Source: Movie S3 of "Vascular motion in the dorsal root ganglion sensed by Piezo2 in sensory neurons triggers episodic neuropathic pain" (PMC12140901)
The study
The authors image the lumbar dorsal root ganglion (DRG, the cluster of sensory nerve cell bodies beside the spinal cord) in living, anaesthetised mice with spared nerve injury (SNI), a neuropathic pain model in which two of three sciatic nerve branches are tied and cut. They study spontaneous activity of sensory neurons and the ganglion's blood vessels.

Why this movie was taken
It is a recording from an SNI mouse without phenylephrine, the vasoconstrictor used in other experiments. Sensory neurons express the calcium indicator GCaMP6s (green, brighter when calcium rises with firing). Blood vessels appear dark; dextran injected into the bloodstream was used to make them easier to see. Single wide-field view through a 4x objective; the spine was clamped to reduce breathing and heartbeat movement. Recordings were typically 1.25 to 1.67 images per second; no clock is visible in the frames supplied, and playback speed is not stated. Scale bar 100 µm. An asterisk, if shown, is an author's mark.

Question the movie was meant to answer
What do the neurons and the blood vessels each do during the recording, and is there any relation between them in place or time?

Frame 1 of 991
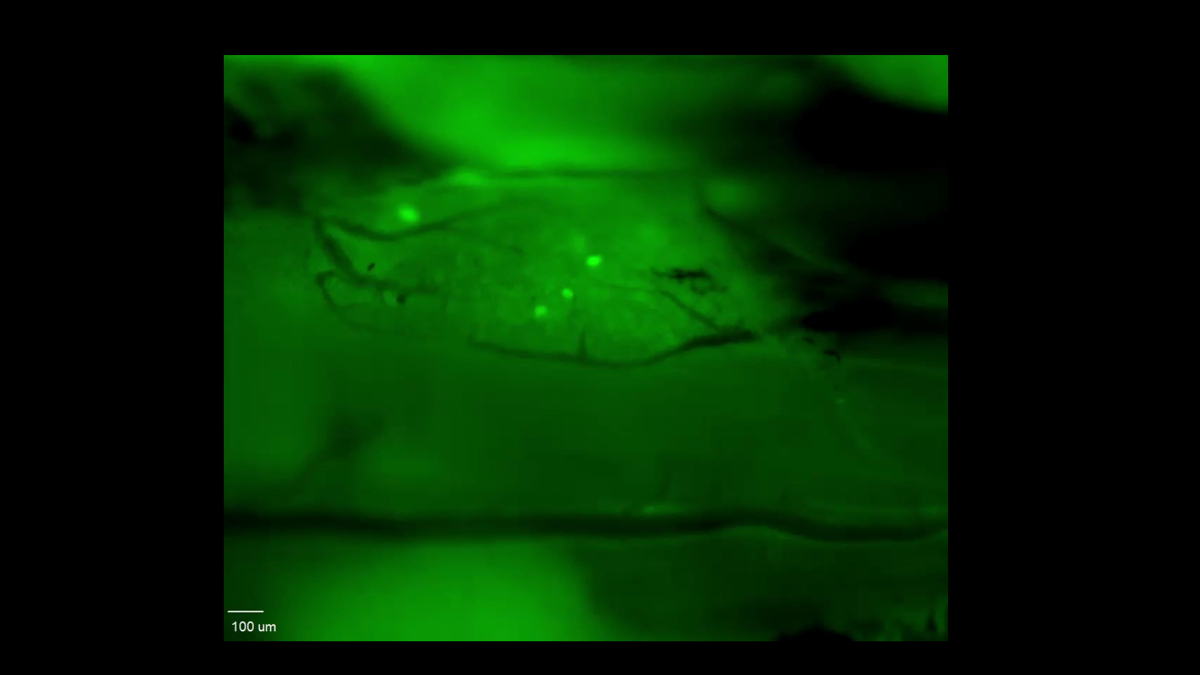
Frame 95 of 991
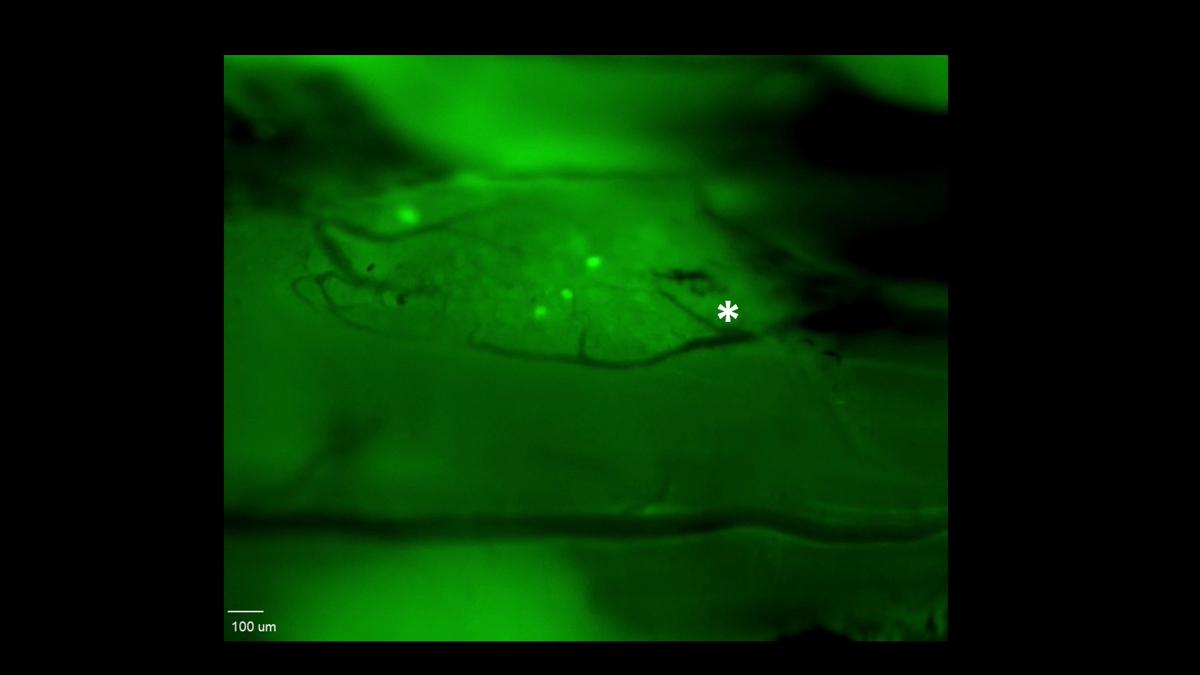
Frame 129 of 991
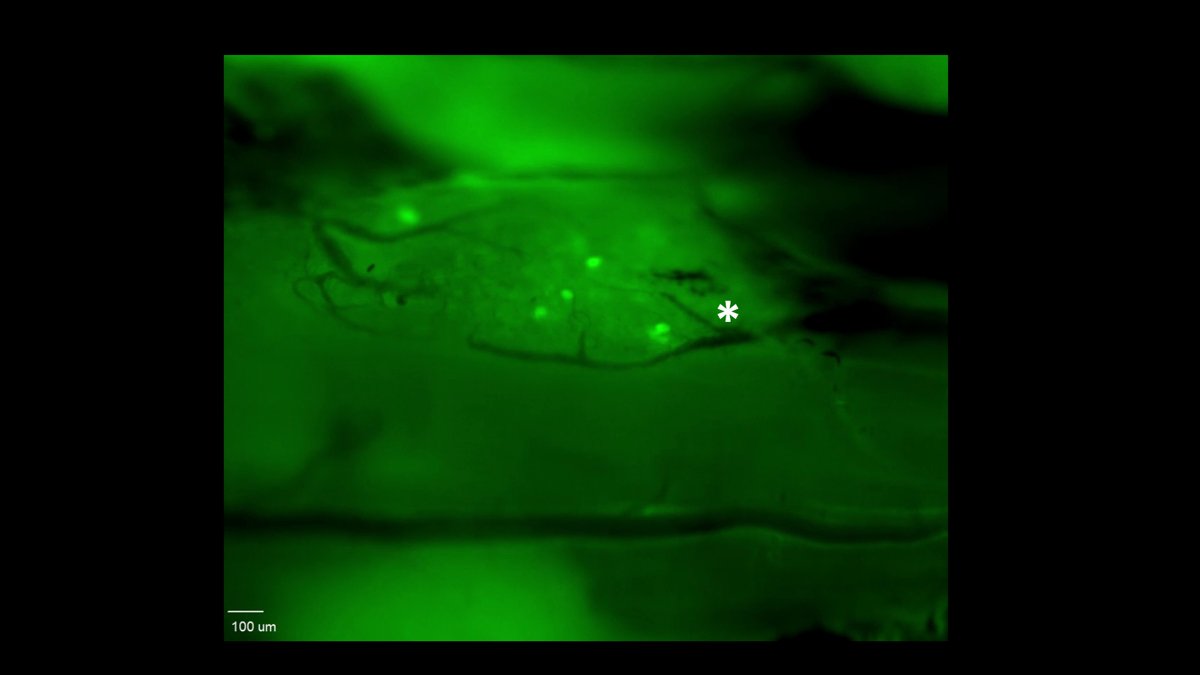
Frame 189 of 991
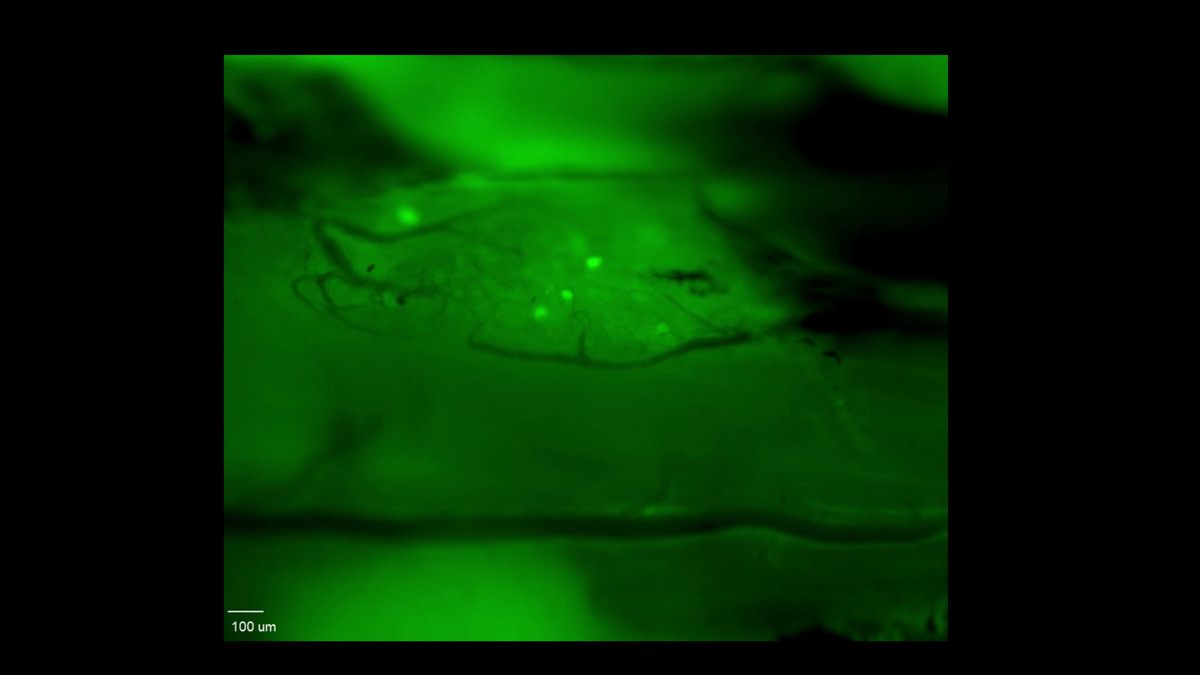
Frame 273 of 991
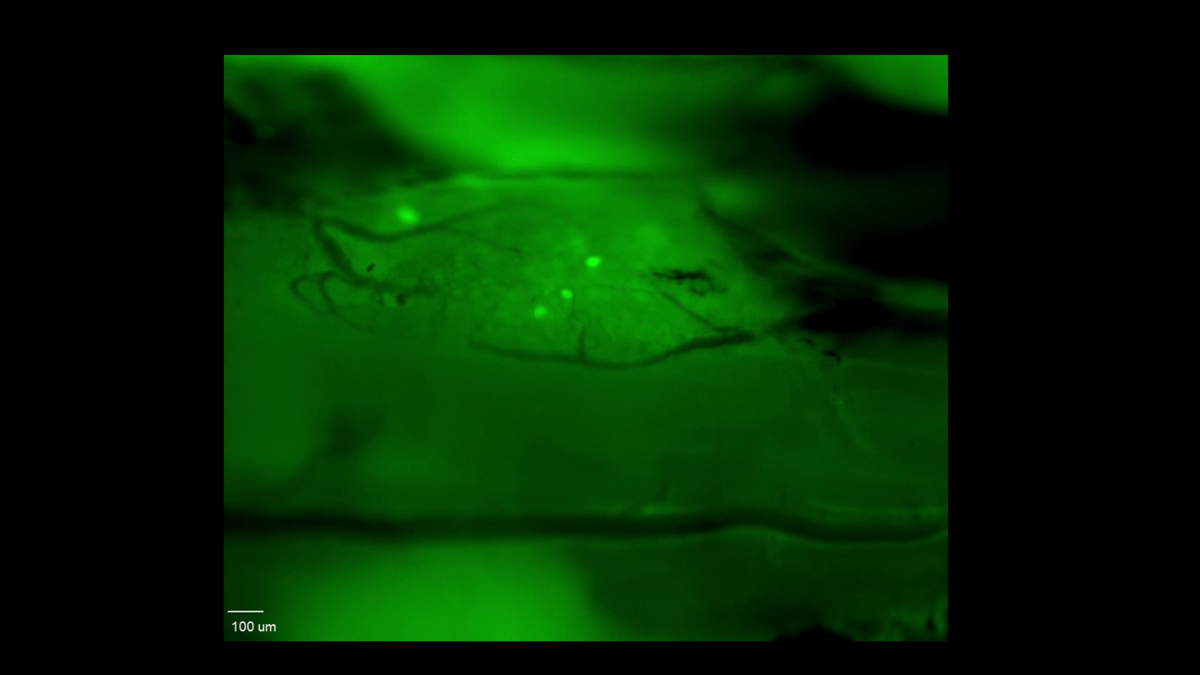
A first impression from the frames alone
A local cluster fires after nearby vessels change, and a stronger vessel response follows the burst. Seen: a dark column passes under the wedge and the converging branch darkens from about frame 75. One soma rises near 105 and neighbours follow from 119. Calcium peaks at 123-137. From about 143 a pale column then leaves the junction and the branch loses over half its contrast. The order vessel, neurons, vessel allows causation in both directions. Established: sensory neurons carry mechanosensitive channels such as Piezo2, and active peptidergic neurons can release vasoactive CGRP. Inference: a small wall movement could recruit primed cells, whose burst then alters local tone or inflow. One burst cannot separate this loop from coincidence, and later strong fillings of the same branch brought no firing.

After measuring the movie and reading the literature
Vessel changes before and after one nerve-cell burst
In one burst of one recording, a dark slug of blood passes a small group of sensory neurons a few seconds before they fire, as the authors already show, and nearby vessels then turn pale, but this paling was not seen to follow other bursts reliably and its cause is untested.

The experiment that would settle this, firing the neurons alone and watching the vessels, is not in these movies. What can be tested is order, place and repetition, and repetition came out negative.

After nerve injury, neighbouring sensory neurons sometimes fire together, and the authors argue that vessel motion triggers them. The finding adds a return leg from neurons to vessels. In 1 burst the whole order is visible. A dark slug passes the border vessel beside the cells at frames 87-91, the first soma rises at 105, neighbours follow at 119-125, and the cluster peaks at 131-137. The lag is about 3-5 s by inferred clock. Figure 1I shows this same burst with the same vessel marked, so the first half is the authors' result. Wall displacement is barely above noise; blood darkness is what changes.

Afterwards there are three palings. The border vessel beside the cells pales from 119-125, nearest first, and this is not simple glow. The trunk pales from about 143, starting 220-280 um away and moving toward the cells. The branch loses 57% of its contrast by about 193, from its upper-left end to the junction. With dextran fluorescein in the plasma, pale most simply means fewer red cells; that is inference. Branch width falls modestly.

Does the return leg hold? For it: the nearest vessel goes first, no source upstream could be traced for that paling, and the branch fall is the fastest in the recording, matched at 0.6% of start times. The branch lies only 105-150 um from the first soma, so its direction decides nothing. Against it: 2 of 3 branch-paling episodes do not follow a wedge burst, the trunk paling starts away from the cells, and after 8 other bursts in five movies only 2 of 43 nearby segments paled unusually, about chance. The test finds the known branch but is weak, and the other movies carried phenylephrine.

The forward leg is not reliable here either: only 1 of 4 strong border fillings and 1 of 3 branch fillings accompany wedge firing, and the automatic test found no unusual near-vessel rise before the other bursts it covered. Its causal support is the paper's poking and Piezo2 work.

I conclude that the sequence is real in one burst. Irregular flow, perhaps with a shared driver, is the likeliest account (about 70%). A local response to firing stays open at about 12%, higher than my first estimate because the nearest vessel paled first.

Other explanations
A. Burst-driven local vascular response (CGRP or other). For: nearest-vessel-first paling with onset 14-20 file frames (about 3-5 s) after the first soma, order, fastest branch fall. Against: trunk paling starts away from the cells, no repeat above chance in 8 other bursts, 2 of 3 branch palings do not follow a wedge burst, slight narrowing where a dilator should widen. About 12%.

B. Common driver (sympathetic burst or pressure change) for vessels before and after. Fits the authors' hypothesis; not measurable here. About 30%, contained within the 70%.

C. Motion, focus, compression or asterisk artefact for the main palings. Shift below 0.3 px; the trunk end is already +20% at frame 145 with the asterisk still on; reference tissue changes at most about 5%. About 5%.

D. Glow from firing cells. Tested in a check and not sufficient: border paling fades before calcium does, and tissue at equal distance brightens less. Directional scatter could still contribute. About 5%.

The remainder (about 8%) is undecided.

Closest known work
Nearest, opened: PMC12140901 (source). Same: this burst and its vessel-first order. Left over: the order and paths of the pale columns after the burst, which I did not find reported there.
PMC7148261 (opened, passages only): neuropeptide cross-talk in the trigeminal ganglion; CGRP and its receptors are present in ganglia. No burst-triggered vessel change in the passages read.
Not opened, titles/openings only: PMC11491361 and PMC8190257 (vessel-to-neuron coupling in olfactory lobe and brain slices), PMC7037473 (Piezo channels in migraine); PMC11024818 (satellite glia after DRG firing), a check.
No paper found on firing-evoked flow change in a DRG; searches cover open titles and abstracts only.

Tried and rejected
My first argument that both palings arise at distant ends was wrong for the branch: all of it lies about 105-150 um from the first soma. My first reading of the border dip as glow was tested and not upheld.
Wall movement as trigger: 0.3-0.5 px, 2-3 SD, not convincing.
Hand-drawn tracks in S5 and S6: the minimum mostly sat at the profile edge, unreliable.
S7: vessels lost in soma glow. Segment test is weak: S6 has 1 near segment, S4 4 over 2 bursts, one S5 burst 3.
Pre-burst rise in the same test: 1 of 9 near segments for burst 1, 0 near segments for the other six bursts; a weak test that does not confirm the vessel-first order elsewhere.
Far segments were unusual in single cases after burst 2 (1 of 5) and the S5 frame-680 burst (1 of 4).
The 'soma' at (690,343) in a check is vessel edge. Poking movies not opened: the probe disturbs vessels.

